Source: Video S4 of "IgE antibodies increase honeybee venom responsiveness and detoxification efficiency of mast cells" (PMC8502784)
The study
The authors examine how mouse and human mast cells respond to honeybee venom, with or without IgE sensitization, and test whether products released by mast cells change the venom's effect on other cells.

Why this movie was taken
It belongs to a cytotoxicity assay on cultured mouse 3T3 fibroblasts in chamber slides. Venom, either untreated or pre-mixed with mast cell supernatant (with or without protamine, a heparin antagonist, or protease inhibitor), was put on the cells and imaging began immediately. This file is most likely the untreated-venom condition, but no label confirms it. Green is Fluo-4, a calcium dye loaded into the cells; turquoise is To-Pro-3, a viability dye that stains nuclei of dead cells. Single-panel confocal fluorescence time lapse, 227 frames, clock 0 to 60 min (about 16 s per frame if evenly spaced). Scale bar 50 µm.

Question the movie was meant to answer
Do the fibroblasts' calcium-dye and viability-dye signals change over an hour after exposure, and if so, when and in which cells?

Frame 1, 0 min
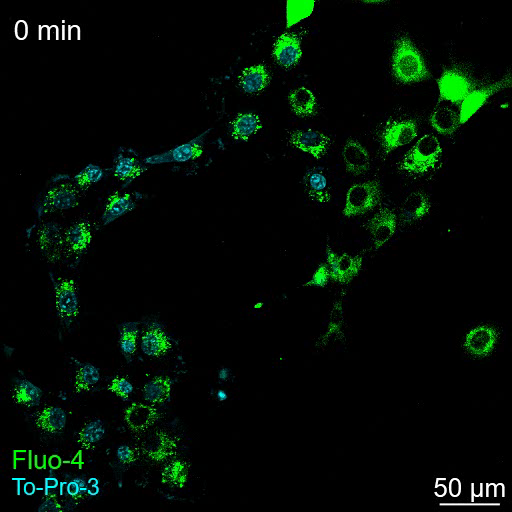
Cultured 3T3 fibroblasts normally hold cytosolic calcium near 100 nM, about ten-thousandfold below the medium, because pumps work behind an intact plasma membrane. Honeybee venom attacks that barrier: from other work, melittin binds phospholipid, oligomerizes and forms pores, and phospholipase A2 hydrolyses the membrane lipids and increases melittin's lysis (PMC7221120). Fluo-4 brightens when calcium rises, while To-Pro-3 enters and binds nucleic acid only once the membrane is breached, so together they can separate calcium entry from loss of barrier function in each cell.

The population is already split at clock zero. Along the strand and in the lower cluster on one side of the field, most fibroblasts have To-Pro-3 in their nuclei and keep Fluo-4 only as perinuclear granules. Their membranes are open; soluble dye has probably leaked out, leaving dye trapped in organelles. Fibroblasts in the opposite group mostly exclude To-Pro-3, with dark nuclei ringed by Fluo-4, so their barriers still hold. A few there and at the top edge are filled with intense Fluo-4, nucleus included. That could be a calcium rise, but equally bright cells appear at time zero in companion wells whose cells still exclude To-Pro-3, so heavy dye loading is at least as likely.

Those companion wells start with almost no To-Pro-3-positive nuclei, so staining and imaging alone do not routinely cause this damage. Either the insult reached these cells before the first scan, one side first, or this well was already injured; a single frame cannot distinguish them.

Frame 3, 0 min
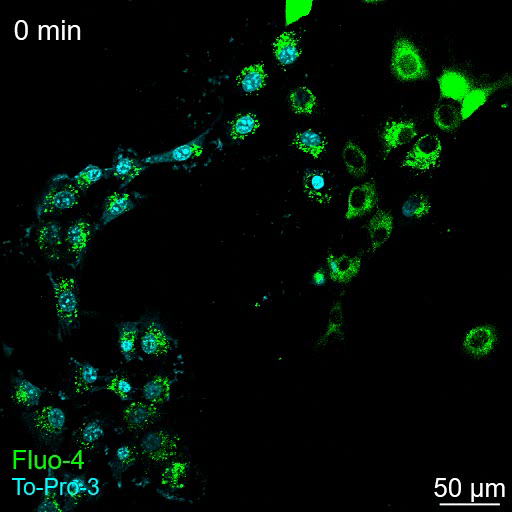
To-Pro-3 is now reaching nuclei throughout the leaking population as we watch. In roughly half a minute, the nuclei already positive along the strand and lower cluster about double their To-Pro-3, so dye is still entering. The last dark nuclei in the lower cluster become stained, as do cells bordering the surviving group and one inside it; their Fluo-4 was mostly granular already, so their membranes had probably begun to leak before nuclear staining showed it. The clear exception is a small spindle-shaped cell beside that group, which between two scans loses its Fluo-4-filled process, rounds up and takes on To-Pro-3.

None of the newly stained cells shows a Fluo-4 flash over this interval. Calcium entry may have preceded imaging, or pores large enough for To-Pro-3 may also let soluble Fluo-4 escape, masking a rise. The intensely Fluo-4-filled cells still exclude To-Pro-3.

New staining at the border makes prior damage alone less likely and favours ongoing pore formation, although To-Pro-3 arriving with the venom could contribute to the rise.

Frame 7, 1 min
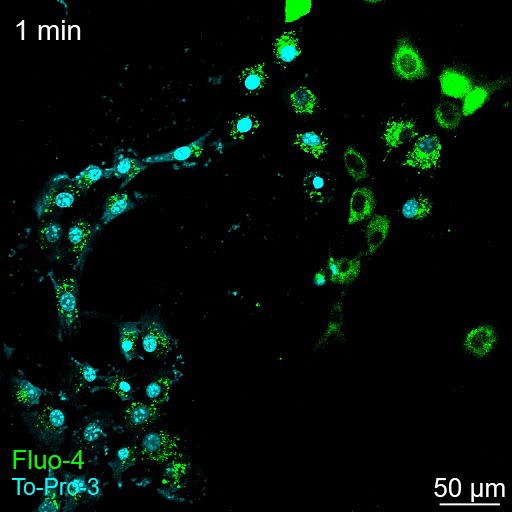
Barrier failure continues, and the fibroblasts now show a likely order of steps. In the surviving group, a cell whose Fluo-4 was already confined to granules around a nearly dark nucleus gradually stains with To-Pro-3, and its similarly granular neighbour begins to. Cells with smooth, diffuse Fluo-4 still largely exclude To-Pro-3. This supports the idea that soluble Fluo-4 leaks out early and masks any calcium rise; nuclear To-Pro-3 probably lags because it must accumulate on abundant DNA. No clear calcium wave appears, and the brightest cells stay filled.

Further along, several nuclei at the upper end of the strand change from brightly spotted to smaller and uniformly intense. The spots are probably the AT-rich chromocentres typical of mouse nuclei, and their loss with shrinkage suggests chromatin collapsing after the membrane opens, as in the compact nucleus already present nearby. Signal saturation could hide some remaining texture, but would not by itself shrink a nucleus.

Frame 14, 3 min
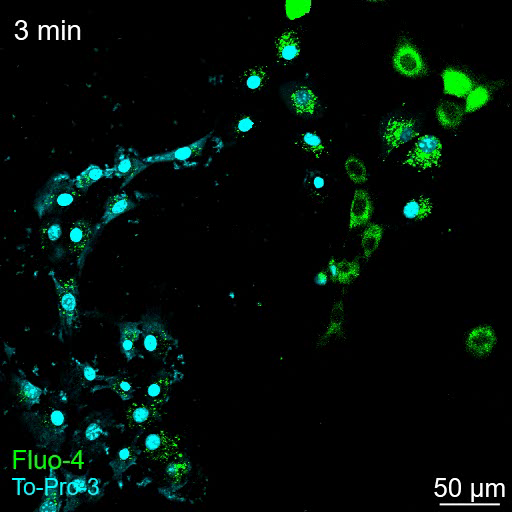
The fibroblasts that have already lost their barrier are now losing their internal compartments too. Granular Fluo-4 fades steadily along the strand and in the cells at its upper end, where one compact-nucleus cell has almost none left, while nuclear To-Pro-3 keeps rising and hides the chromocentres in many nuclei. Organelles are probably leaking dye or calcium as melittin and phospholipase reach their membranes. General bleaching fits less well, because more recently breached cells keep dense granules. The nuclei at the upper end of the strand also keep shrinking and now cover roughly two-thirds to three-quarters of their area at the start, so the chromatin is still condensing.

In the surviving group, the two neighbouring granular cells keep gaining To-Pro-3. A faint To-Pro-3 haze now outlines the spread cytoplasm of one of them and of another granular cell nearby, probably dye bound to RNA, so these cells are permeabilized without having rounded up.

The smooth Fluo-4 cells still exclude To-Pro-3, and the intensely filled ones stay filled. A few in the chain look slightly narrower, perhaps contracting. Damage is therefore deepening in cells that were already granular, while the smooth cells still hold.

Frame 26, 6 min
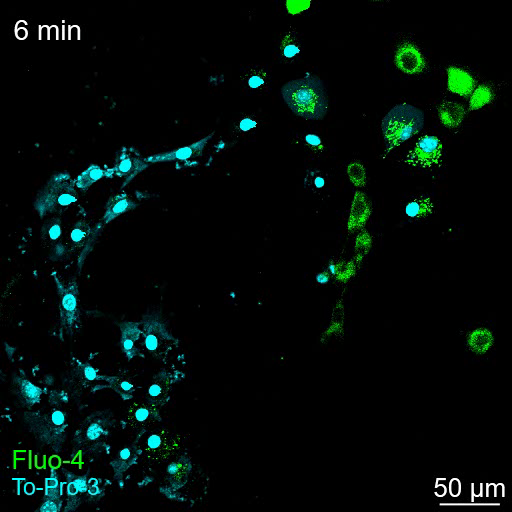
The permeabilized fibroblasts keep deteriorating, and two of the granular ones are filling with To-Pro-3 throughout their spread cytoplasm. The haze strengthens by about half in roughly two minutes and turns even, while the Fluo-4 granules stay around the nucleus or to one side. Its outline barely changes, growing slightly in one cell and shrinking slightly in the other, so the dye is probably binding cytoplasmic RNA inside an existing margin; marked swelling is not shown, although a flat scan could miss thickening.

Along the strand, Fluo-4 granules are now almost gone, and more nuclei lose their chromocentre pattern. The compact nuclei at its upper end continue to shrink toward about 60-70% of their starting area, the gradual condensation expected of dying nuclei. Small projections on several of the brightest all point along the scan line and are probably detector overload, not chromatin bulging out.

No smooth Fluo-4 cell becomes To-Pro-3-positive. Chain cells draw in and their dark nuclei become less distinct, and the brightest pair loses spread edges. Contraction driven by calcium is plausible, but Fluo-4 shows no new surge.

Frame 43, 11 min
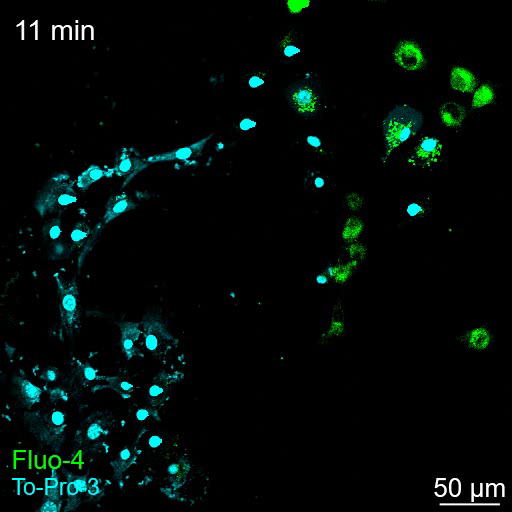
The chain of surviving fibroblasts is losing its grip on the substrate. Its cells draw in slowly, then within about the last minute the uppermost ones speed up and are pulled toward the cluster below, the end cell moving some 10 µm and rounding while permeabilized neighbours stay put. Slow drawing-in followed by faster retreat suggests actomyosin tension outlasting failing adhesions. Calcium could drive this, but Fluo-4 does not surge; the end cell dims as it moves, perhaps by lifting out of focus. These cells still exclude To-Pro-3, so detachment precedes detectable barrier failure here.

One permeabilized cell with a To-Pro-3-filled cytoplasm loses most of that haze over roughly the last two minutes, leaving granules around its nucleus. The haze fades from one margin inward over several scans and does not vanish at once, so the stained cytoplasm is probably draining through widening holes, not bursting. Its nucleus stains more strongly meanwhile. Its neighbour keeps its haze and also gains nuclear stain. Another granular cell nearly empties of Fluo-4.

The brightest Fluo-4 pair fades without taking up To-Pro-3, one member much more than the other, perhaps through calcium extrusion, dye loss or bleaching.

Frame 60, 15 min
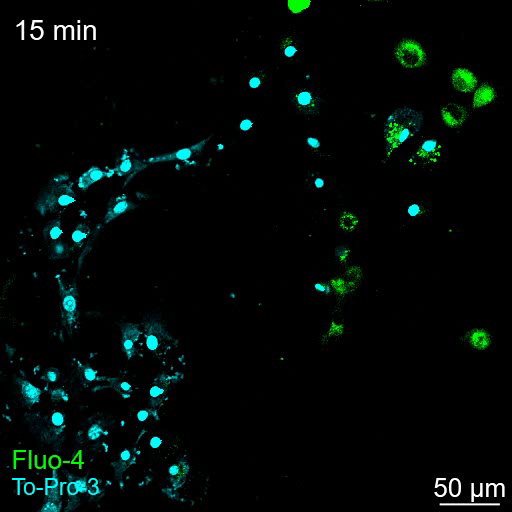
Barrier failure now reaches the smooth Fluo-4 fibroblasts. The two upper chain cells keep retreating until about 13 min, the end cell covering some 25 µm more and regaining its brightness, so its earlier dimming was probably focus. At about 14 min the second cell loses its diffuse Fluo-4 within one scan, keeping only a small clump, and gains a faint To-Pro-3 haze in the next. Soluble dye therefore escapes just before To-Pro-3 becomes detectable. No Fluo-4 surge precedes it, though one shorter than a scan could be missed. Delayed failure could reflect pores accumulating until repair is overwhelmed.

As the second cell fails, the end cell above it springs back about 10 µm away from the cluster within a minute. The second cell had probably been pulling on it, and that pull ended when its membrane opened. The end cell then seems to start the same step: its Fluo-4 becomes a granular ring around a dark, still To-Pro-3-negative nucleus.

The permeabilized cell whose haze drained loses nearly all its granules as its nucleus stains more strongly; its neighbour's haze turns thin and speckled. The intensely filled cells hold. The first-killed nuclei at the upper end of the strand continue to shrink, now to less than half of their starting area.

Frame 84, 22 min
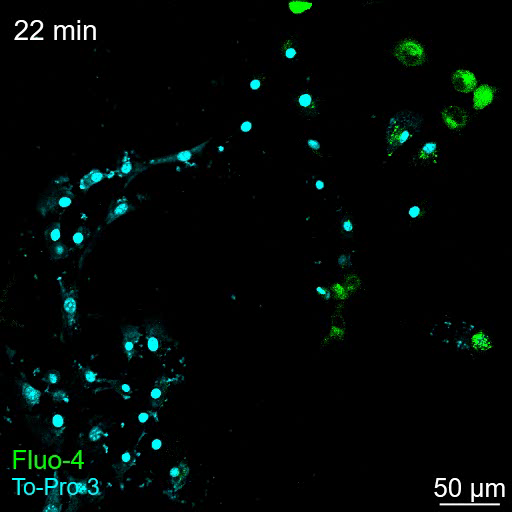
The upper chain fibroblasts complete the sequence begun earlier. The end cell, a Fluo-4 granular ring around a dark nucleus at 15 min, takes up To-Pro-3 by 16 min; its nucleus brightens, then looks more compact as its granules vanish over about five minutes. This confirms that soluble dye loss preceded detectable To-Pro-3 entry here, with organelle contents lost last. The second cell loses its Fluo-4 clump but keeps only a faint To-Pro-3 haze, perhaps because its nucleus lies out of focus.

One cell of the brightest pair gains roughly 40% in Fluo-4 by about 20 min while still excluding To-Pro-3. Calcium is probably rising behind a largely intact barrier, although rounding could add signal; its touching neighbour shows no comparable rise.

Between 21 and 22 min, bright To-Pro-3 specks appear beside the isolated lower cell as its Fluo-4 drops by about a quarter and turns granular. A torn or permeabilized edge is likely, because the specks appear together with the dye loss; its nucleus is only just starting to show To-Pro-3.

The first-killed nuclei along the strand shrink more slowly now, the uppermost to about a third of their starting area, and some dim enough to show texture again.

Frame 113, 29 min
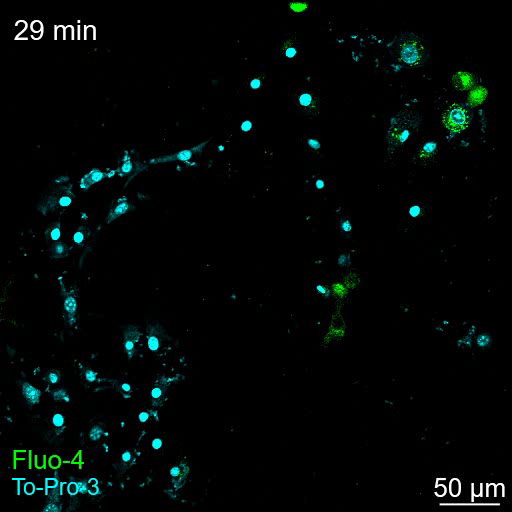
Barrier failure now takes three more of the holdouts, each following the order seen before. The isolated lower cell stains with To-Pro-3 by 23 min and has lost almost all Fluo-4 by 26 min, a quicker collapse than the chain's end cell showed. Its To-Pro-3 specks came before nuclear staining, so they were probably its own permeabilized edge or processes rather than drifting debris.

After a quiet stretch, two smooth Fluo-4 cells in the upper group fail within about a minute of each other. By 28 min their Fluo-4 is a granular ring, and by 29 min both nuclei bind To-Pro-3, still large and textured. Similar specks appear beside them, probably attached remnants. In one, the granules brighten, perhaps because calcium floods dye-containing organelles.

The bright pair between them still excludes To-Pro-3, so failure timing varies between neighbours, perhaps with repair capacity. The member that gained Fluo-4 now dims and shrinks without staining, so its rise was not sustained. The lower chain cluster also holds.

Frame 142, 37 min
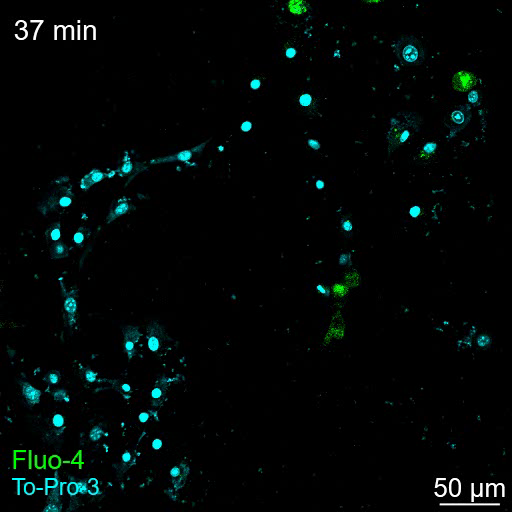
Barrier failure now reaches a member of the bright pair. It still excludes To-Pro-3 at 31 min while its Fluo-4 creeps up slightly; then, at 32 min, it loses more than half its Fluo-4 within one scan and shrinks to a granular remnant. Its nucleus is stained by 33 min and the granules are gone by about 36 min. High Fluo-4 therefore did not protect it, and contact did not synchronize its neighbour, which remains To-Pro-3-negative while Fluo-4 concentrates in its centre, perhaps in or over the nucleus.

The two cells permeabilized near 29 min lose their organelle granules at different rates, one by about 32 min, the other by about 36. Within a few minutes of staining their nuclei shrink, one by about a quarter and the other by about 40%, while To-Pro-3 sharpens into a rim and internal clumps. Chromatin is therefore condensing while keeping its texture, without the uniform look of the earliest dead nuclei; clearing cytoplasmic signal and less detector overload may also sharpen it.

At the top edge, the intensely filled cell abruptly turns granular at 37 min, with To-Pro-3 specks nearby, probably beginning the same sequence. The lower chain cluster holds, but Fluo-4 now covers the formerly dark centre of its spindle-shaped cell.

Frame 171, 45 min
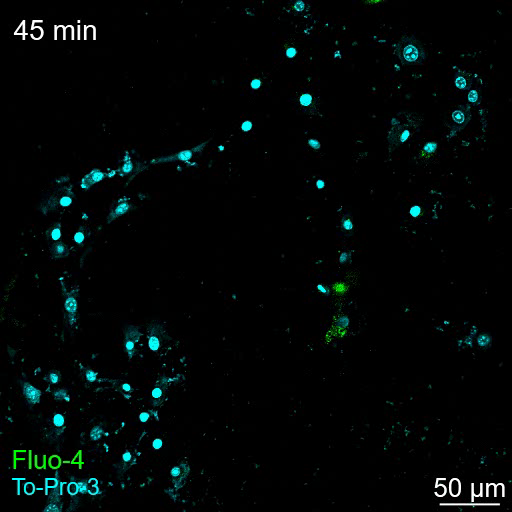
Barrier failure takes most of the remaining holdouts. The top-edge cell, granular at 37 min, has a stained nucleus by 38 min, about half a minute later, and loses its granules by about 42. The last member of the bright pair goes at 38 min: its intense Fluo-4 shrinks to granules in one scan, its nucleus binds To-Pro-3 in the next, and the granules are gone by about 43 min. The gap between losing soluble dye and detectable To-Pro-3 entry is therefore short in both, although one had held fully until then. Both nuclei keep their chromatin texture, like others that failed late.

The lower chain cluster is now breaking too. Its spindle-shaped cell is still smooth at 44 min, but by 45 min it is granular with a faintly stained nucleus. The diffuse cell above fades without To-Pro-3, through dye loss or lifting out of focus. Their brighter companion still holds, as does a partly visible cell at the top edge.

None of these failures starts with a visible Fluo-4 surge. Long-dead cells barely change.

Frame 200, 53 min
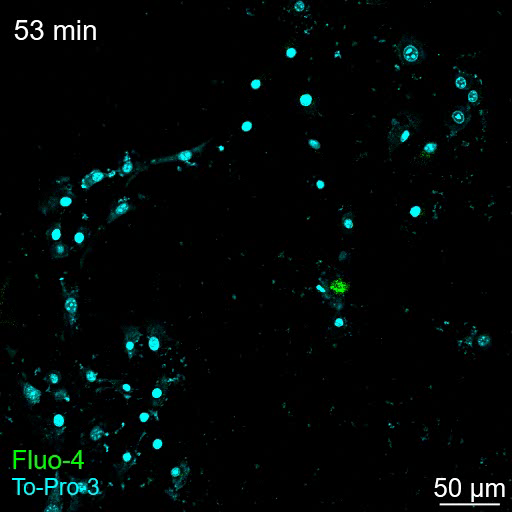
Barrier failure now reaches the last visible holdouts. The spindle-shaped cell finishes quickly: its nucleus, faintly stained at 45 min, binds To-Pro-3 strongly by 46 min, while its Fluo-4 granules brighten by about a quarter up to 47 min, thin out by 49 and are gone by 50. Organelle contents are again lost last, and the nucleus ends small and bright, so late failure does not always preserve chromatin texture.

Its brighter companion keeps a compact Fluo-4 signal until 52 min; then, within one scan at 53 min, its Fluo-4 nearly doubles into a broader cluster of granules, with To-Pro-3 specks and haze beside it but no clear nuclear stain. It is probably opening now, and calcium flooding the remaining dye is the likeliest cause of the jump, though a shift in focus could add to it.

A faint To-Pro-3 patch between the two grows from about 46-49 min where a thin Fluo-4 bridge had joined them, so it is probably a connecting process that has opened. The diffuse cell that faded earlier lay on the companion's other side and shows no To-Pro-3.

The top-edge cell loses its Fluo-4 by about 48 min, but with its nucleus out of view, permeabilization cannot be confirmed. Long-dead cells barely change.

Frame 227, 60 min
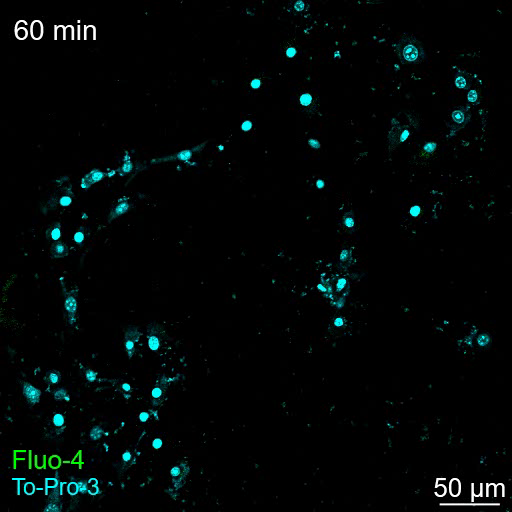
The last clearly visible holdout, the brighter lower-chain fibroblast, now loses its barrier, confirming that it was opening at 53 min. Within about half a minute of its Fluo-4 jump, To-Pro-3 fills its nucleus inside a ring of Fluo-4 granules, with more stained specks around it, probably membrane or process remnants. The granules thin over the next two minutes and are gone by about 57, while the nucleus ends compact. Here the Fluo-4 rise and To-Pro-3 entry came almost together, and organelle contents are once more lost last.

A weak To-Pro-3 haze also appears from 54 min where the diffuse neighbouring cell had faded, so that cell may be an opened remnant, though specks spreading from the dying cell could account for it. Just up the chain, a faintly stained body gradually gains To-Pro-3 and nucleus-like texture, with haze around it. It is probably an already permeabilized cell accumulating dye slowly, or a nucleus settling into focus.

Long-dead nuclei barely change. A weak, granular Fluo-4 patch at one side edge shows no nucleus and cannot be scored.

Over the hour, failure was staggered cell by cell, ending with To-Pro-3 in essentially every visible nucleus. That fits venom pores accumulating until each cell's repair is overwhelmed, though without a labelled venom-free control the cause cannot be proved.

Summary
The fibroblasts' plasma membranes normally keep calcium and To-Pro-3 out and soluble Fluo-4 in. At 0 min the population is already split: most cells along the strand and lower cluster have To-Pro-3 in their nuclei and only granular Fluo-4, while the opposite group mostly holds. By 3 min To-Pro-3 has risen sharply and several granular cells in that group stain. The smooth Fluo-4 cells then fail one by one: the upper chain at about 14–16 min, the isolated cell and two upper cells at 22–29, the bright pair at about 32 and 38, the top-edge cell at 37–38, and the lower chain at 45–53. Most well-followed cells lose diffuse Fluo-4, stain with To-Pro-3 within about a minute, then lose their granules over minutes. Early-killed nuclei shrink steadily until about 25 min, at the strand's upper end to a third of their starting area. By 60 min essentially every visible nucleus is stained. In other work, melittin forms pores and phospholipase A2 attacks lipids (PMC7221120); staggered failure probably reflects such damage outpacing repair at different times.

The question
The movie answers this partly. To-Pro-3 clearly changes: many nuclei are faintly stained at 0 min, strongly stained by 3 min, and nearly all are stained by 60 min. Fluo-4 mainly falls, from diffuse to granular to absent. One bright-pair cell gained signal transiently from about 15–17 min, and some late cells brightened as they opened, one nearly doubling at 53 min, but no general calcium surge appears. Calcium entry is not excluded: it could precede imaging or be masked by dye leakage. Five companion wells start with almost no stained nuclei, and one stays almost unstained for the hour while its Fluo-4 fades, so imaging alone does not cause this death, but Fluo-4 loss alone does not prove it. Condition labels are missing. If the eleven files follow the eleven videos, this is Video S10, in the human mast cell supernatant series, not S4 and perhaps not untreated venom. Damage before 0 min and the lack of a labelled venom-free control also prevent firm attribution.

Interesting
1. Soluble Fluo-4 usually leaves before To-Pro-3 is detectable, by about 15 seconds to a minute, yet in the last holdout Fluo-4 jumps as To-Pro-3 enters. Pores may differ in number or growth rate between cells. I am fairly confident of the order, less of the cause. Test with a calcium-insensitive soluble dye, graded dextrans and purified melittin.

2. Upper chain fibroblasts retreat some 35 µm at about 10–13 min while still excluding To-Pro-3, and the end cell springs back about 10 µm when its neighbour fails at 14 min. Adhesion therefore fails before detectable permeabilization, and the neighbour was probably pulling. The movements are clear; contraction by calcium or cut adhesions is a guess. Test with blebbistatin, calcium-free medium and protease inhibitors.

3. Many early nuclei condense slowly to compact, uniform bodies, whereas several late ones shrink within minutes but keep a rim and chromocentres (37 and 60 min). Chromatin fate may depend on how abruptly ions enter. The shrinkage is well supported; the early–late difference is not: the spindle-shaped cell is an exception, and some strand nuclei regain texture as they dim, implicating saturation. Test with H2B-GFP at unsaturated gain across venom doses.

